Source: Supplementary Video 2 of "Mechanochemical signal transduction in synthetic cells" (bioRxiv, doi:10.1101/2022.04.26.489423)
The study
The authors build synthetic cells from giant lipid vesicles, DNA origami units placed in the vesicle membrane, and DNA filaments that mimic a cytoskeleton. They test chemical and mechanical signalling across the membrane.

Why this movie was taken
It is a test in bulk solution, with no vesicles, membrane or living cells, of how the DNA filaments respond to a single-stranded DNA called the invader strand. The filaments are hollow and self-assemble from double-crossover DNA tiles; they carry single-stranded overhangs to which the invader can bind. Invader strand (10 µM) is added from the right-hand side of the field. There is a single confocal channel: orange is Cy3 attached to the DNA of the filaments (excitation 561 nm). The invader strand is not shown in a separate colour. The file opens with a text title card, followed by one image panel with a printed clock, which ends at 03:09 (apparently min:s; the format is not stated). The frame interval is not given. Scale bar 30 µm.

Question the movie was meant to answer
Does the Cy3-labelled DNA change in appearance after invader strand is added, and if so, where in the field and when?

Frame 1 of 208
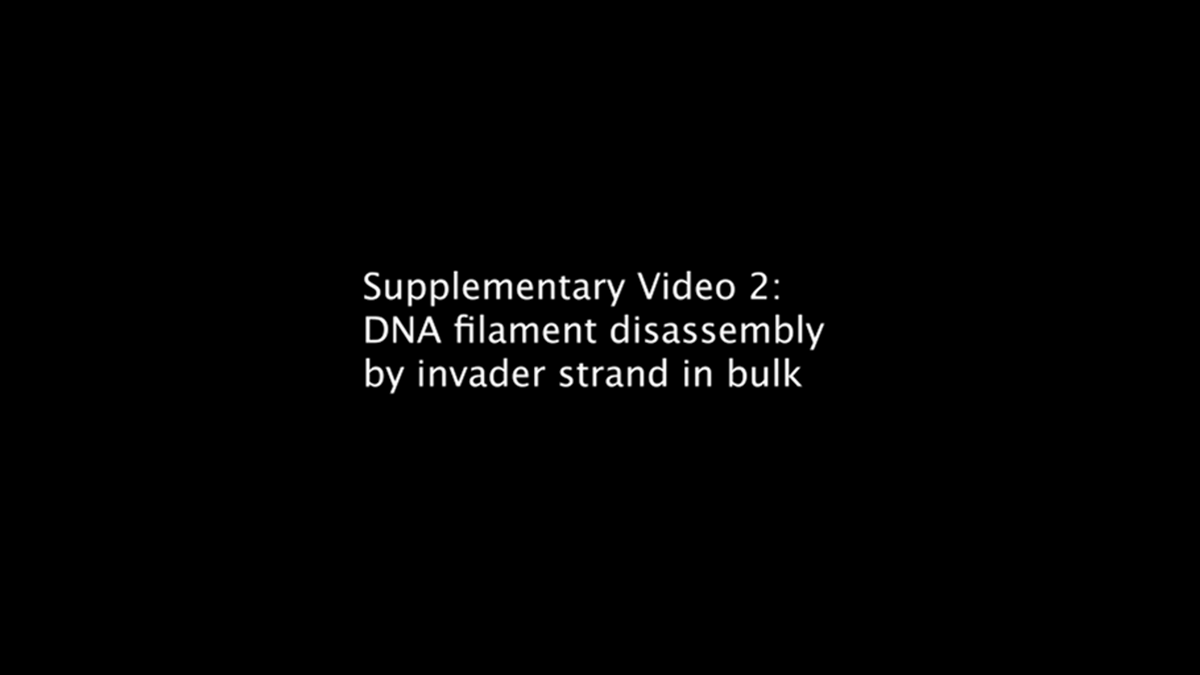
The system is a cell-free stand-in for a cytoskeleton: hollow DNA filaments built from double-crossover tiles, each tile a small set of strands woven into two parallel helices. In other work on such nanotubes, short sticky ends pair neighbouring tiles into a lattice that closes into a tube. Each bond is weak, but many together hold a filament micrometres long.

The filaments also carry single-stranded overhangs, which probably act as toeholds. An invader strand would pair with the overhang, then displace a strand holding tiles together by branch migration, with the extra base pairs driving the reaction and no enzyme or ATP needed. Cy3 rides on the filament DNA, so it reports where that DNA is and whether it is gathered in filaments or dispersed; loss of filaments need not mean loss of dye.

Because invader enters from the right, a response limited by its delivery should begin there and spread across the field. Bleaching or focus drift would have no reason to follow that order, though flow from the addition could also sweep filaments away.

No filaments are visible yet, only the title card. It names the outcome as disassembly, which is the authors' conclusion; the starting state of the DNA is still unseen.

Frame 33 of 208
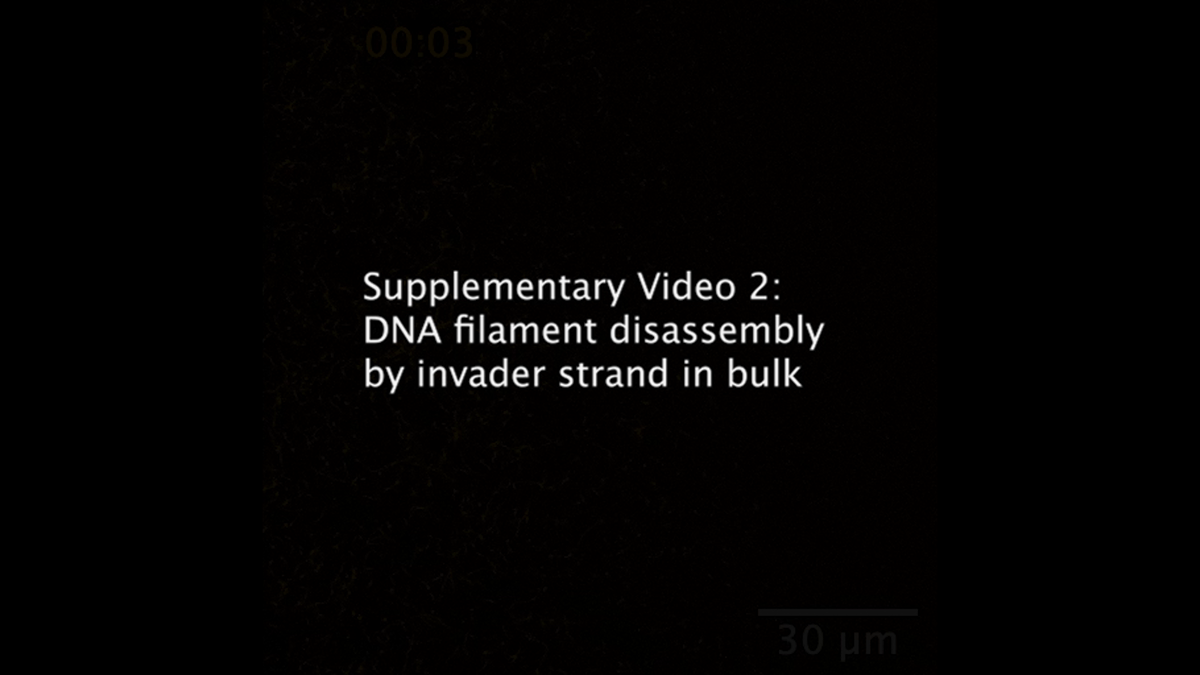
The Cy3-labelled DNA is assembled into short, separate filaments a few micrometres long, and at 00:03 they are already spread unevenly. They are plentiful on the side away from the invader source, thin out across the middle, and are almost undetectable on the side where invader enters.

That is the order expected if invader strands have already reached the nearer filaments and taken them apart. A short DNA strand probably diffuses a few tens of micrometres in several seconds, so invader added shortly before recording, or carried in by flow, could have acted by now. However, no intact field was recorded beforehand, so filaments pushed aside by the added liquid, or a tilted or unevenly lit focal plane, would look the same.

The image is still fading in beneath the title, so faint filaments near the source could be missed and disassembly itself has not yet been seen.

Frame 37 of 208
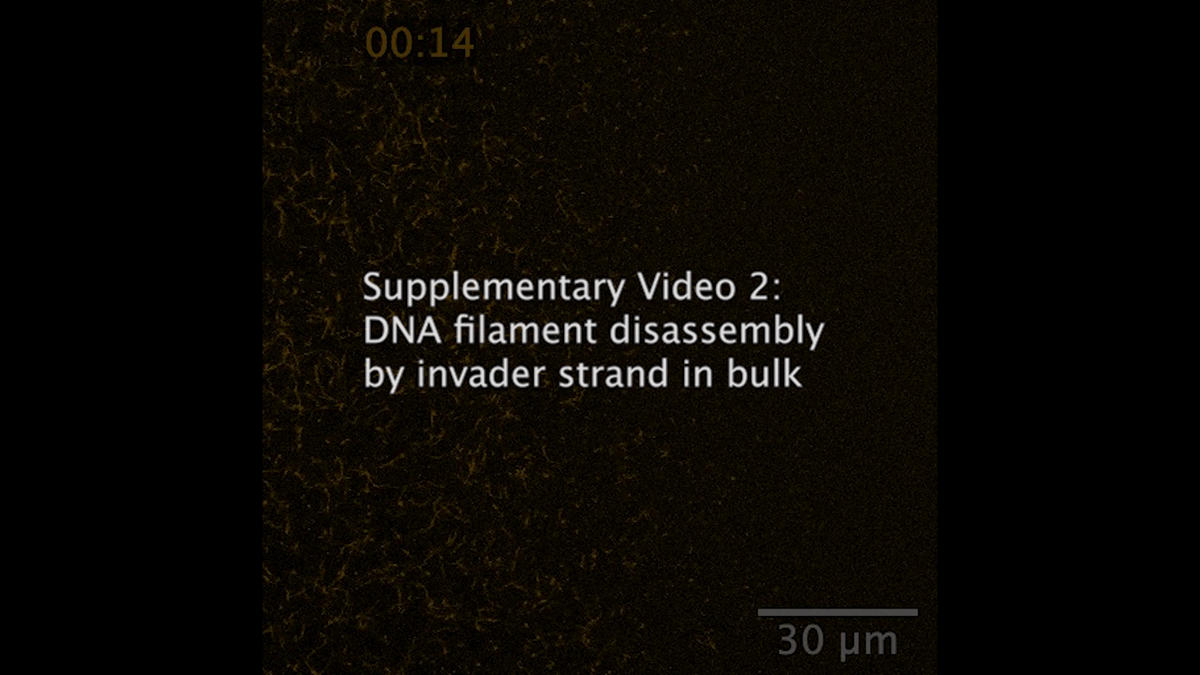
The filaments look to be caught partway through disassembly, graded by distance from the invader source. By 00:14 those farthest away are still several micrometres long, bent and sometimes clustered, while the middle holds mainly short pieces and dots, and the side where invader enters has none. The clearer image confirms that the filament gap seen earlier was not just the fade-in.

The empty side is not black: it carries an even, grainy haze above the blank margin. This could be Cy3 on released tiles or strands too small and mobile to resolve, although detector background could contribute. It makes poor illumination a weaker explanation, and the short middle pieces fit filaments breaking up better than intact ones being swept aside, though tilted focus remains possible.

The surviving filaments rearrange between images, as Brownian motion would do, but they also share a drift of about 0.6 µm per second toward the source. That probably reflects residual flow from the addition, or a slow shift of the sample, and its direction is the wrong one for invader liquid pushing filaments away. Their boundary has not clearly advanced in these 11 seconds, and the rising brightness is the fade-in, not assembly.

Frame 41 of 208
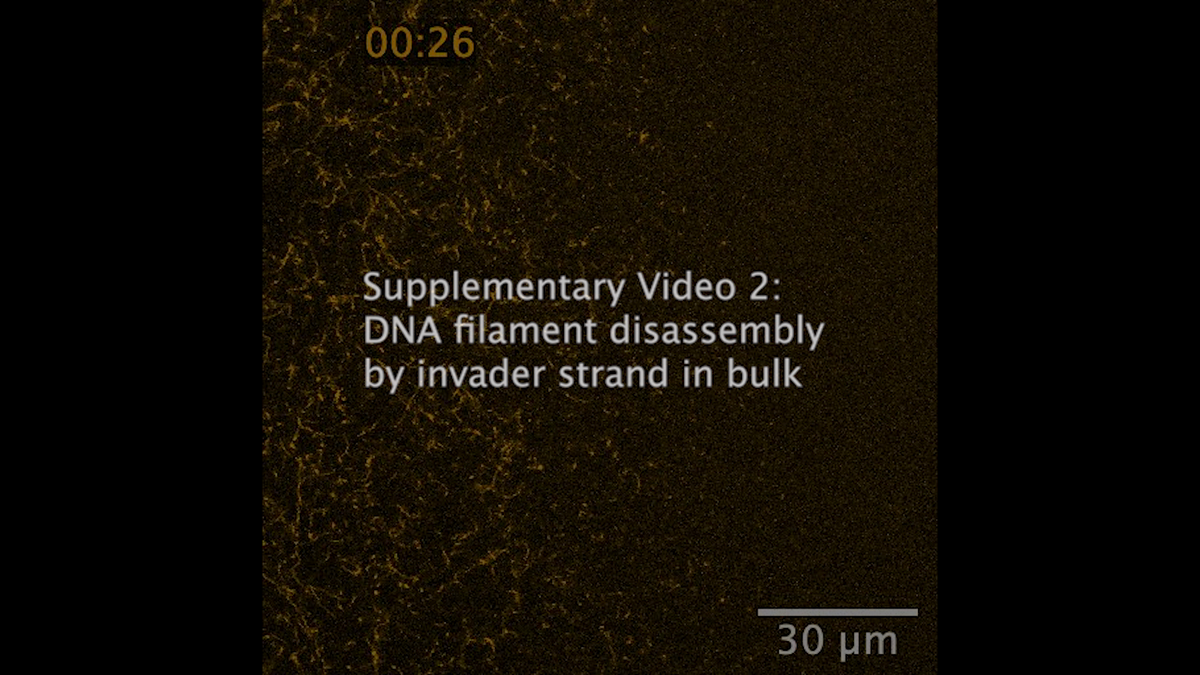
The invader strands have not visibly worked deeper into the filament population, since at 00:26 the dense filaments still end about 50 µm from the side farthest from the source, as they did at 00:14. The edge is ragged, and the middle keeps only short pieces, scattered dots and an occasional small cluster.

The filaments themselves are still carried toward the source, at roughly 0.5 µm per second. A population that moves toward the invader while its edge stays in place is probably losing filaments there as they arrive, so a standing edge need not mean that disassembly has stopped. Filaments leaving the focal plane could contribute.

The haze on the cleared side now looks brighter than the gaps between the surviving filaments. Uniform detector background would not do that, so it supports Cy3-DNA that has stayed in solution as tiles or strands too small and mobile to resolve.

Farthest from the source, filaments remain long, bent and tangled, with bright knots that are probably overlaps or clumps, so little invader has probably acted there yet.

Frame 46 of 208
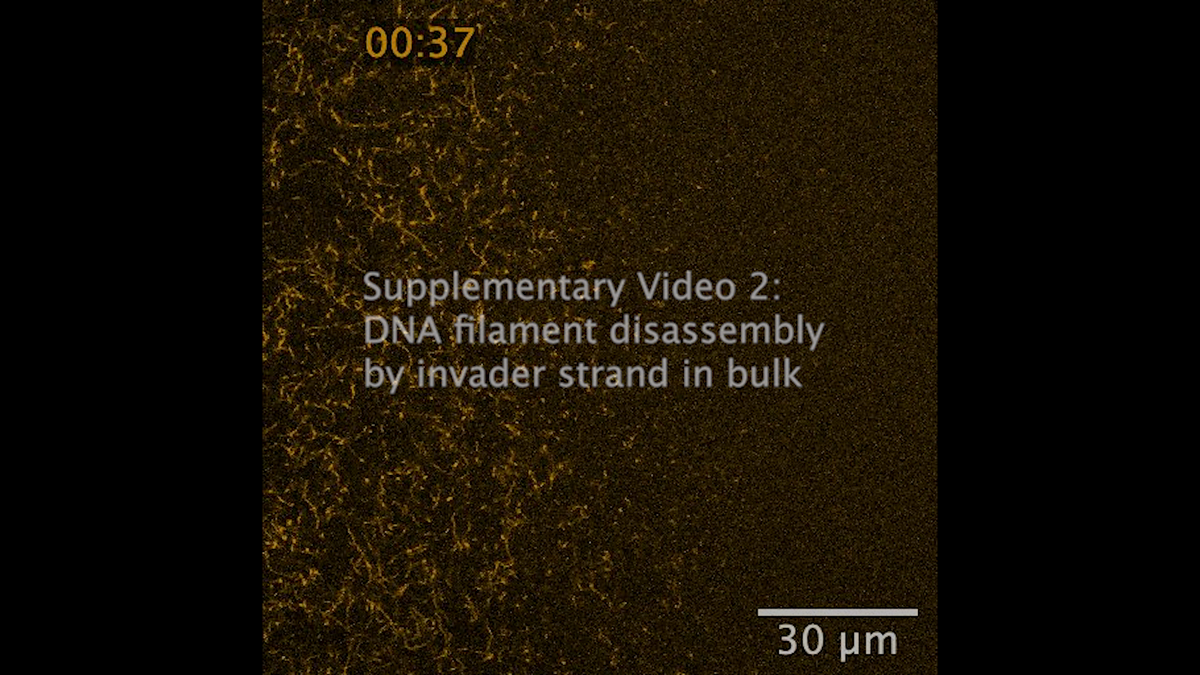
The invader seems to be held up at the edge of the filament population. Over these 11 seconds the dense filaments still end in much the same ragged zone, breaking into short pieces and dots through the middle, and the edge shifts by several micrometres between images without a consistent direction.

A short free strand would probably diffuse across much of this field within tens of seconds, yet filaments far from the source remain long and bent. One likely reason is that overhangs at the edge capture invader, leaving little to travel further; slow strand displacement or limited supply could do the same. The filaments also still drift toward the source, at about 0.5 µm per second. That brings fresh overhangs to the edge and would push the edge forward by several micrometres if none were lost, so its standstill probably hides disassembly that keeps pace with the supply.

Most individual filaments cannot be followed from one image to the next, so they are probably unanchored, with diffusion added to this shared drift. The haze remains stronger on the cleared side than in the gaps farthest from the source, consistent with dispersed Cy3-DNA. The sharper, brighter filaments reflect the fade-in, not regrowth.

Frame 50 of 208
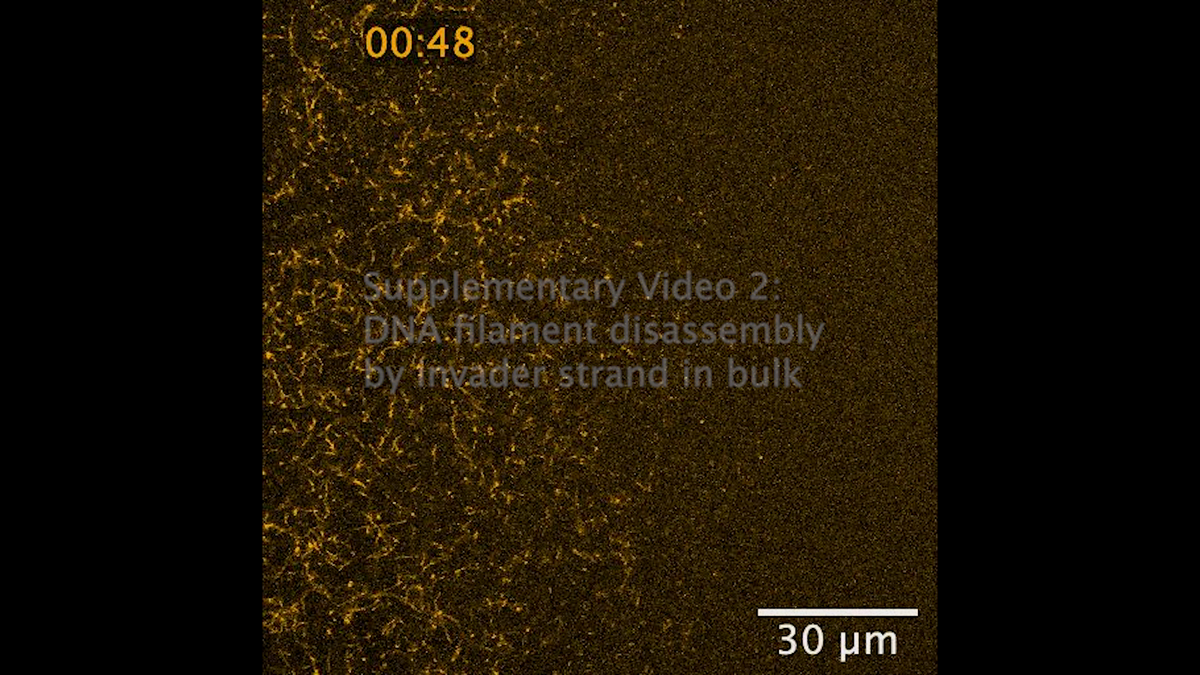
The edge of the filament population still holds, with no net advance of disassembly resolved between 00:37 and 00:48. Filaments give way to short pieces and dots across the same ragged middle zone, and the small shifts there match the image-to-image variation. The filaments' drift toward the source is slower now, perhaps 0.2 to 0.3 µm per second, so fewer are being carried into the edge. Farther from the source, filaments still bend and overlap into bright knots. Some look shorter or more clumped, but as they move through the thin focal plane, a long filament can appear as a short piece, so this is not yet evidence of cutting.

The Cy3 haze remains stronger on the cleared side than in the gaps between the filaments farthest from the source. Single released tiles would probably diffuse tens of micrometres within about a minute and blur that difference. Its persistence suggests either that release is recent or continuing, or that some of the haze is larger, slower fragments too small to resolve. The flow that probably carries the filaments could also maintain it, by bringing unreacted solution in from the far side. The general brightening is still the fade-in.

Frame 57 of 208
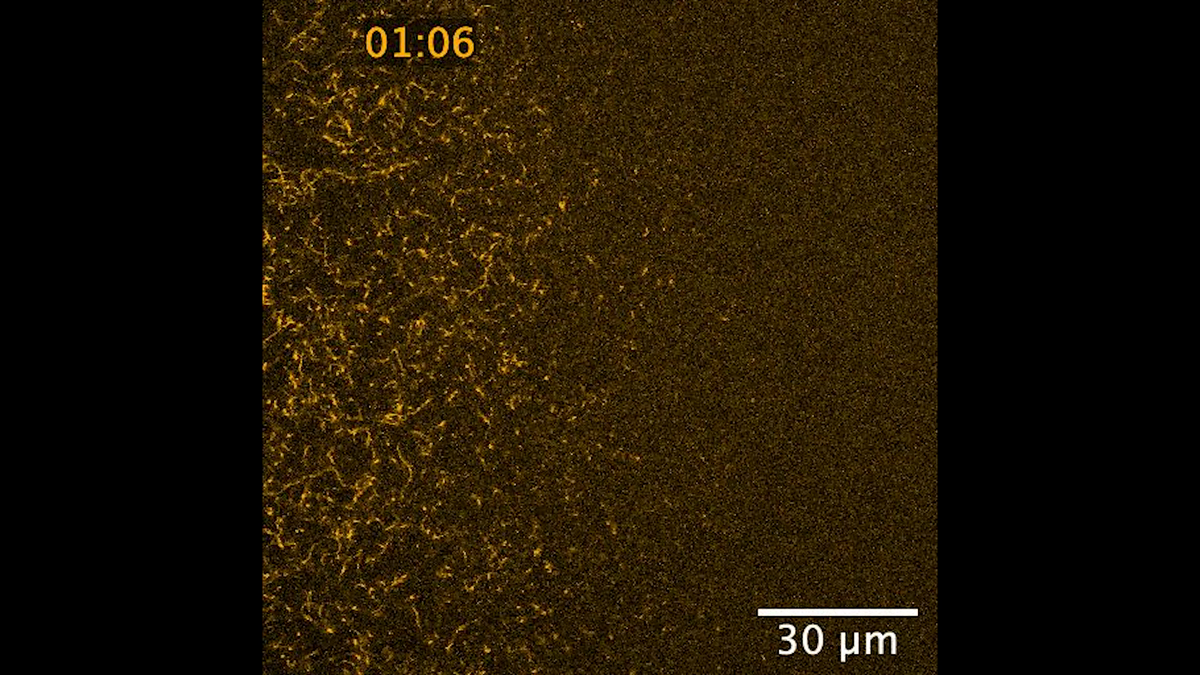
The invader is probably consuming filaments at the edge of the population, but slowly. Between 00:48 and 01:06 the outer fringe of dots and short pieces withdraws by about 10 µm, while the dense filaments behind it end only about 3 µm farther from the source, which is within the earlier back-and-forth. The retreat therefore remains tentative. The filaments again drift toward the source at roughly 0.5 µm per second, so an edge that loses ground at all probably means filaments are now lost slightly faster than they arrive. A slow advance would also fit invader being captured as it meets fresh overhangs.

Deeper in, filaments are still long and bent, so most of their tile contacts there must be intact. A strand roughly 20 µm long appears at 01:06 where none was seen three seconds before, too sudden for growth; it is probably several filaments touching, or a long one drifting into focus.

The Cy3 haze persists on the cleared side, as expected if the DNA is dispersed rather than destroyed. With the title gone and the fade-in over, later brightness changes can be read more directly.

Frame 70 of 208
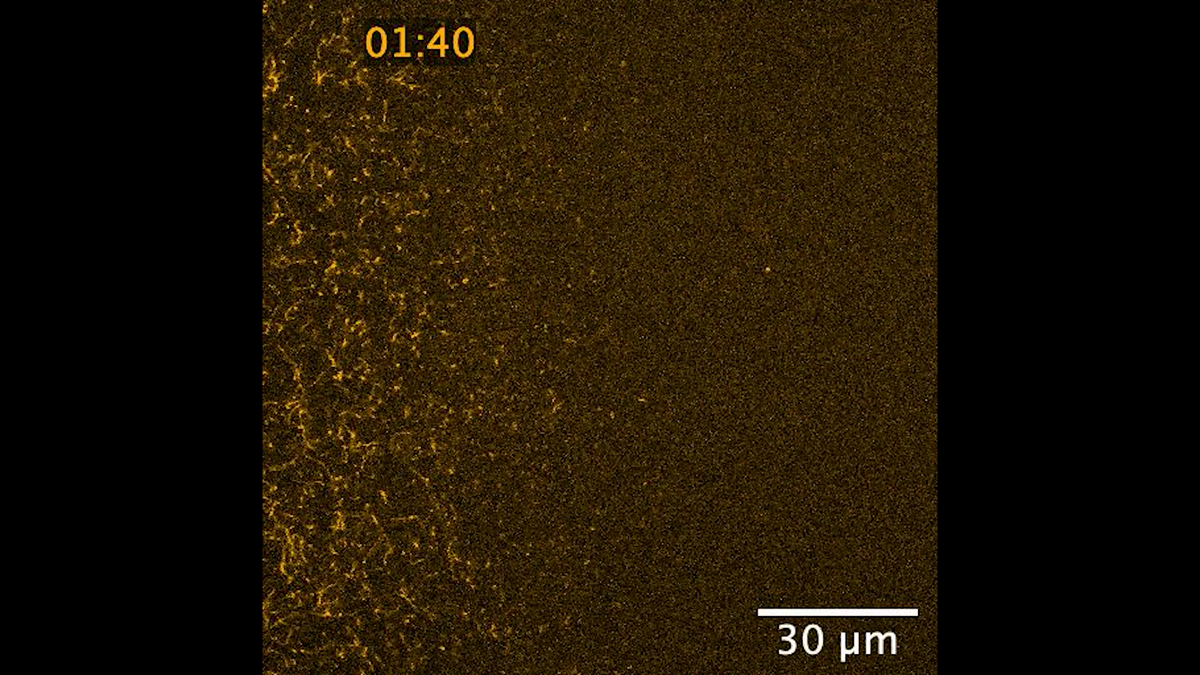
The invader front is now clearly moving through the filament population, so the retreat that was tentative at 01:06 holds up. The dense filaments end nearly 20 µm farther from the source at 01:40 than at 01:06, well beyond the image-to-image variation. The retreat is uneven, smaller until about 01:21 and then more obvious, and averages roughly 0.5 µm per second. Such a slow front fits capture: invader probably fills the overhangs at the edge before much of it can pass deeper. Part of the change may be that the drift feeding filaments into the edge is fading, to about 0.2 µm per second or less, so losses there are no longer replaced.

The newly cleared strip keeps dim dots and short pieces in a Cy3 haze, as expected if tubes fall apart into small, mobile DNA. Sweeping does not explain the retreat, because the filaments have drifted toward the source rather than away from it, and those at the far side cover no more of the field than before. Bleaching would not leave the haze. Filaments could still leave the focal plane.

Farthest from the source, bent filaments and bright clusters persist, so disassembly there is incomplete at most. The 20 µm strand was not recognisable by 01:10, favouring a transient contact or a pass through focus.

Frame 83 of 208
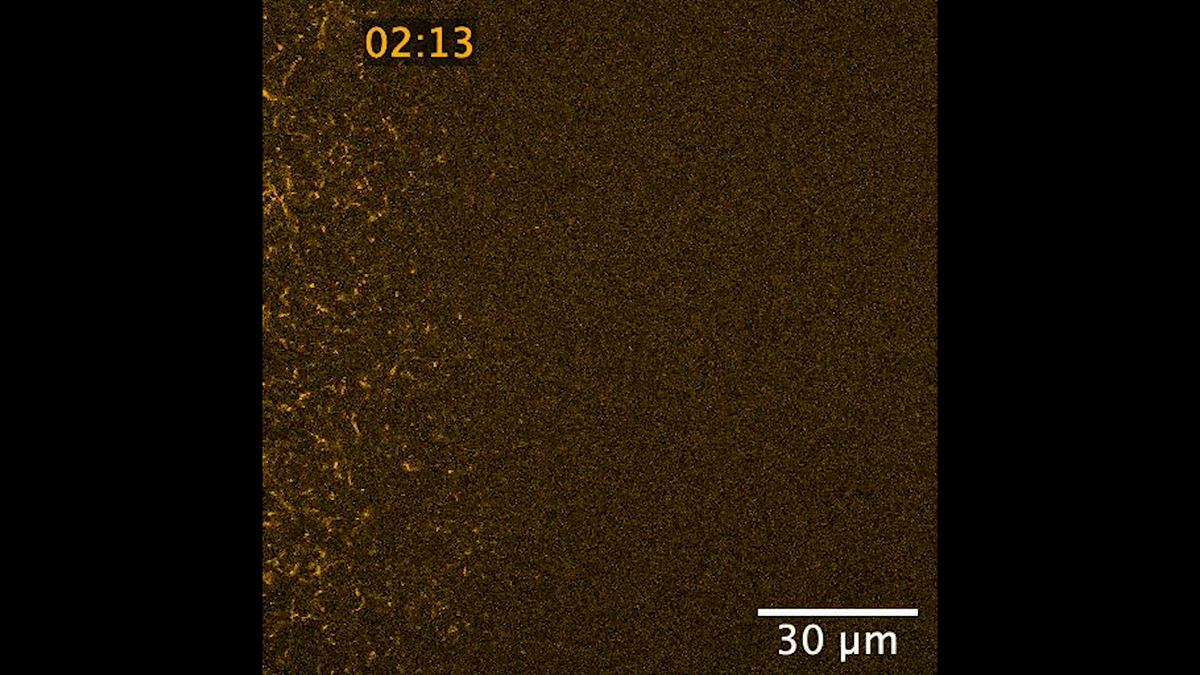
The invader is now reaching the last filament zone in view. By 02:13 the dense filaments end roughly 15 µm farther from the source than at 01:40. That is close to the earlier front speed, so overhang capture still plausibly sets the pace, although the edge wavers by several micrometres along the way.

Behind the edge, the remaining filaments also become sparser and mostly shorter, so the reaction zone is probably broad: some invader slips past the first overhangs and weakens tubes deeper in. The thinning is uneven, since long filaments seen at 02:10 are largely missing three seconds later. Movement through focus therefore contributes to single images, and whole-tube disassembly cannot be timed.

The Cy3 haze between the surviving filaments has risen further and is now stronger than on the cleared side, by roughly a tenth, whereas before 01:00 the gaps farthest from the source were the darker place. This fits Cy3-DNA being released locally faster than it spreads, although out-of-focus filaments could add to it. The filaments do not crowd against the far edge, which argues against simple sweeping, though some may leave the field.

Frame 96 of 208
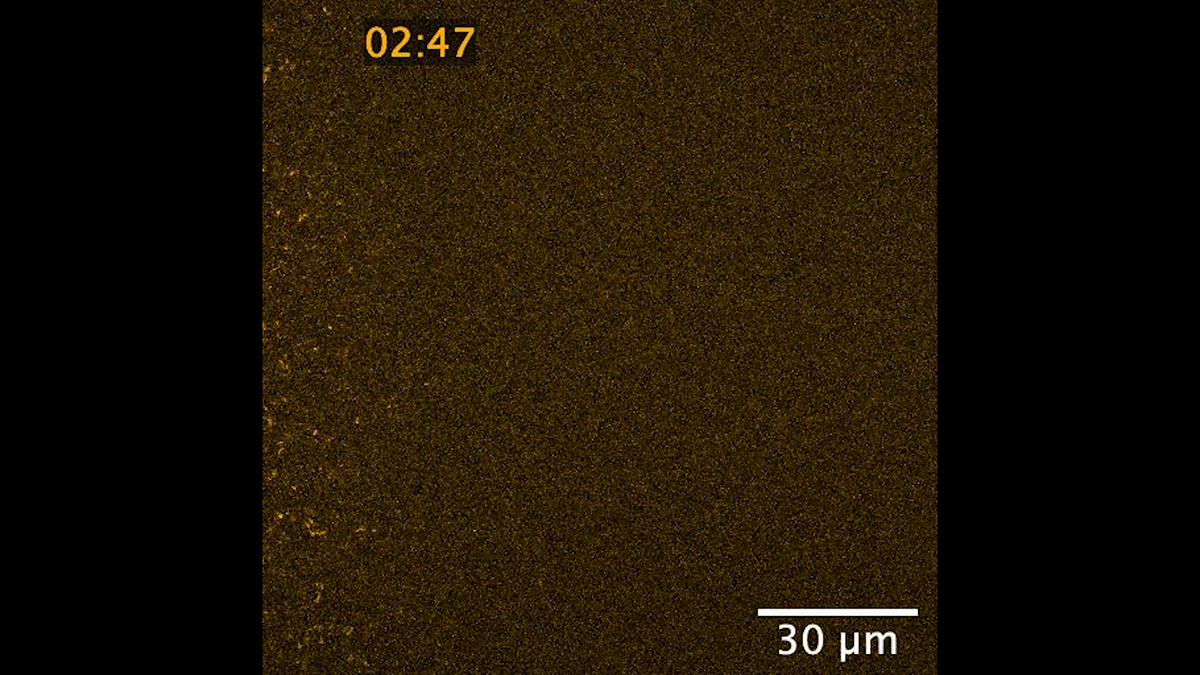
The last filaments in view are coming apart across the whole remaining zone, not only at its edge. At 02:17 a number are still a few micrometres long. Between 02:25 and 02:36 they become patchier and shorter, and by 02:47 only scattered dots and a few short, bent pieces remain, mostly within about 20 µm of the side farthest from the invader. About three-quarters of the filament coverage present at 02:17 is lost in these 30 seconds, with the part nearer the source still emptying first.

This thinning throughout the zone strengthens the case for a broad reaction zone. Probably so few free overhangs remain that invader is no longer held at the edge, and tubes that have already lost many tile contacts fail within tens of seconds of one another. Single images still vary, as with a curled piece seen at 02:43, so individual tubes cannot be timed.

The local excess of Cy3 haze between the survivors shrinks, and the haze approaches the level of the cleared side, as expected if released DNA stays in solution and spreads. No pile-up of filaments forms at the far edge, but some could still have drifted out of view.

